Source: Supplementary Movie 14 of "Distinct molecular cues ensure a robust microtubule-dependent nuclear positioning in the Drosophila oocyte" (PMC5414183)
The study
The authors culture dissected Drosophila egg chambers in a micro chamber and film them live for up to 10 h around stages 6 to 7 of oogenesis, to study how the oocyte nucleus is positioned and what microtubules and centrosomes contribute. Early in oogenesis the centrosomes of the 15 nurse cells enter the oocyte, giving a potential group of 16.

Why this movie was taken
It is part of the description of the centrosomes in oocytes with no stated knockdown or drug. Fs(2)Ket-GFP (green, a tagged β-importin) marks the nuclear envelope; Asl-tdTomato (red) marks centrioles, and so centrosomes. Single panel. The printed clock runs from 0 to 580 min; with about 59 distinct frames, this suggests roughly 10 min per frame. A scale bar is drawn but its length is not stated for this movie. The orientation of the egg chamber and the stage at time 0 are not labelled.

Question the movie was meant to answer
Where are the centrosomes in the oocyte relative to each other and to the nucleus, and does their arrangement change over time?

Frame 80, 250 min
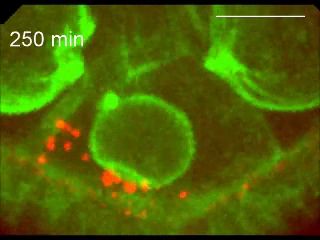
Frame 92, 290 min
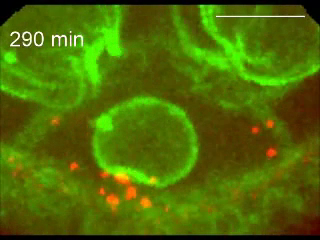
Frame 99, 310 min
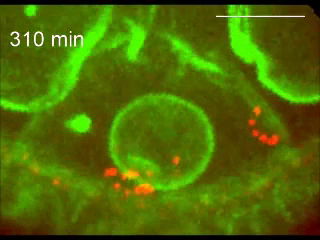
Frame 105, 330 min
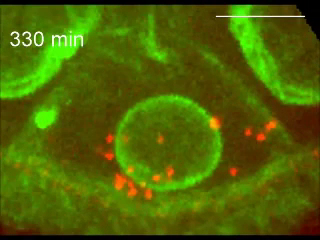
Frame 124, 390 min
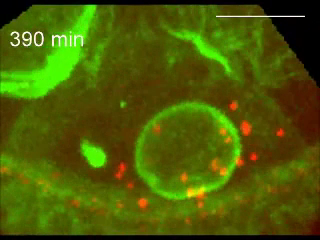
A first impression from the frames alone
Deep nuclear dents appear where centrosomes are sandwiched between nucleus and posterior cortex, which suggests that denting needs a mechanical backstop. Seen: the clear β-importin-lined notches and folds (about 250-310, 400-410 and 460 min) lie on the side facing the posterior cortex or follicle cells, with Asl foci at their mouth. They form once the nucleus has come close to that cortex. The larger, tighter clump on the nuclear flank at 110-160 min had open cytoplasm beside it and left the envelope nearly round. The groups near either anterior corner, the trailing rows at 410-460 min and the foci overlying the nucleus make no comparable dent. Inference: a centrosome aster may dent the nucleus only when its microtubules can brace against a nearby cortex. Otherwise the aster moves instead of the envelope. Centrosome number alone would then be a poor predictor of force, and gap width a better one. The slight flattening at 10 min, when the posterior gap was also small, fits. Projection and depth shifts limit the geometry.

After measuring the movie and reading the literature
Nuclear dents do not require a nearby cortex
In one fly egg cell the nucleus was dented more often when it lay close to the cell's rear wall, but it was also dented with the wall several micrometres away, as were nuclei elsewhere in the same paper, so a narrow gap is not required and whether it makes dents deeper is untested.

The Drosophila oocyte nucleus is often dented on its posterior face, where centrosomes and most microtubules lie. The first reader saw the deepest dents of Movie 14 with centrosomes caught between nucleus and posterior cortex, and proposed that denting needs a nearby wall to brace against.

The tests that would settle this, 3D measurement in many oocytes and ablation in the gap, could not be run. What could be counted in this one nucleus favours an association. Over 0-340 min, 7 of 15 time points with a gap under 20 px were dented by both tracings, against 1 of 20 with a wider gap. The deepest notches and folds, at about 230-320 min, have Asl foci at their mouth and come when the gap has fallen below roughly 2 um, if the bar is 10 um.

The requirement, however, fails. The movie opens with a centrosome clump capping a concave posterior notch, found by all three segmentations at 0 min, with the cortex about 6-7 um behind. A flattened face is visible at 10 min, less securely traced, with a gap about as wide, so the claim that the gap was then small is wrong by this measure. By 60-150 min the gap is still wide, a large clump is still close, and the nucleus is round.

Three other nuclei in the paper are dented with a wide gap: Movie 1 at 8 of 8 time points, cortex mostly 5-6 um away, and Supplementary Figs 2A and 2K, judged by eye. Centrosomes are labelled in two of these four nuclei. In the one Asl-RNAi oocyte, 13 time points with gaps of 7-20 px show no deep notch, so a narrow gap is not sufficient; its measured deficits overlap shallow dents, so no more can be said. Against me, the late dents of Movies 11 and 12 face a nearby anterior cortex, though centrosomes are unlabelled.

The best account is the known one: microtubule-dependent indentation near posterior centrosomes. The source paper measures indentations in 50 recordings, shows relaxation in colcemid and after posterior ablation, and prints dented frames of this movie in Fig 4d. It was not found to relate depth to gap.

Seen: dents at narrow and at wide gaps. Untested: what causes the dents in this oocyte, whether the centrosome-to-cortex distance matters, and whether a close cortex deepens a dent that would form anyway. The association is confounded with stage, centrosome spread, focal plane and nuclear area.

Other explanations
(1) A narrow gap is required, about 5%. For: 7 of 15 against 1 of 20 time points, Spearman -0.66. Against: wide-gap dents in 4 nuclei. A looser form, that microtubules push off a more distant cortex or the cytoplasm, is not excluded and is close to the existing pushing model.

(2) A narrow gap is not required but deepens dents, about 15%. For: same counts; fold-like dents only after the gap closes. Against: one nucleus, confounded; Movie 1 dents deepen with no steady narrowing of the gap.

(3) Passive squeezing of centrosomes between nucleus and cortex at 230-320 min, about 5%. For: foci lie in the gap. Against: comparable dents relax in colcemid or after ablation, and wide-gap dents exist. Not tested in this movie.

(4) Slack or smaller nucleus, or change of plane, about 5% as sole cause. Outlined area is about 6,230 px at 0 min, 8,250 at 150 min (round), 7,360-7,540 at 260-290 min (dented), but also 8,085 at 310 min with a fold, which goes against it. Early area is affected by saturation.

(5) Restraint on the far side: the dented nuclei in Supp Fig 2A and 2K lie near the anterior cortex. But here the nucleus is also anterior and round at 60-100 min. Not quantified.

(6) Display saturation: thickens the early envelope, but the 0 min concavity is in both the inner and outer edge.

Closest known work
Nearest paper opened: PMC5414183, the source. Same: posterior nuclear dents, near centrosomes, relaxed by colcemid or ablation. Left as new: only the association, in one nucleus, of more frequent dents with a narrow posterior gap, which is confounded.

Zhao et al., Science 2012 (ref. 16): not found in the PMC searches, not opened; known here only through the source text and reviewer report, as microtubules growing from centrosomes behind the nucleus pushing and indenting it. I could not check whether it discusses bracing on the cortex.

Titles and openings only, not opened: PMC6829894 (fission yeast nuclear mechanics), PMC8015250 (fission yeast nuclear movement).

Six searches listed no paper relating oocyte nuclear denting to gap width.

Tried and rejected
- Three segmentations. All give an outer concavity at 0, 260 and 320 min. They disagree at 10, 250, 290, 300 and 310 min: at 310 min 0.9, 13.0 and 5.1 px. At 240 and 280 min all three read below 1 px although the envelope looks flattened.
- Inner-edge depth is noisy: it gives 3.6 px at 90 min, 7.7 at 40 min and 4.6 at 190 min, so it was not used for counts.
- Depth-gap correlation rejected as evidence of cause: one autocorrelated series.
- Cortex trace unreliable at 10-20 min and after about 430 min.
- Movie 1 gap: several candidate readings per frame (3.7-8.9 um), so only an approximate value is claimed.
- Asl-RNAi contours before 80 min merged with dark vesicles; 8 of 21 time points discarded.
- Movie 13 could not test the gap.

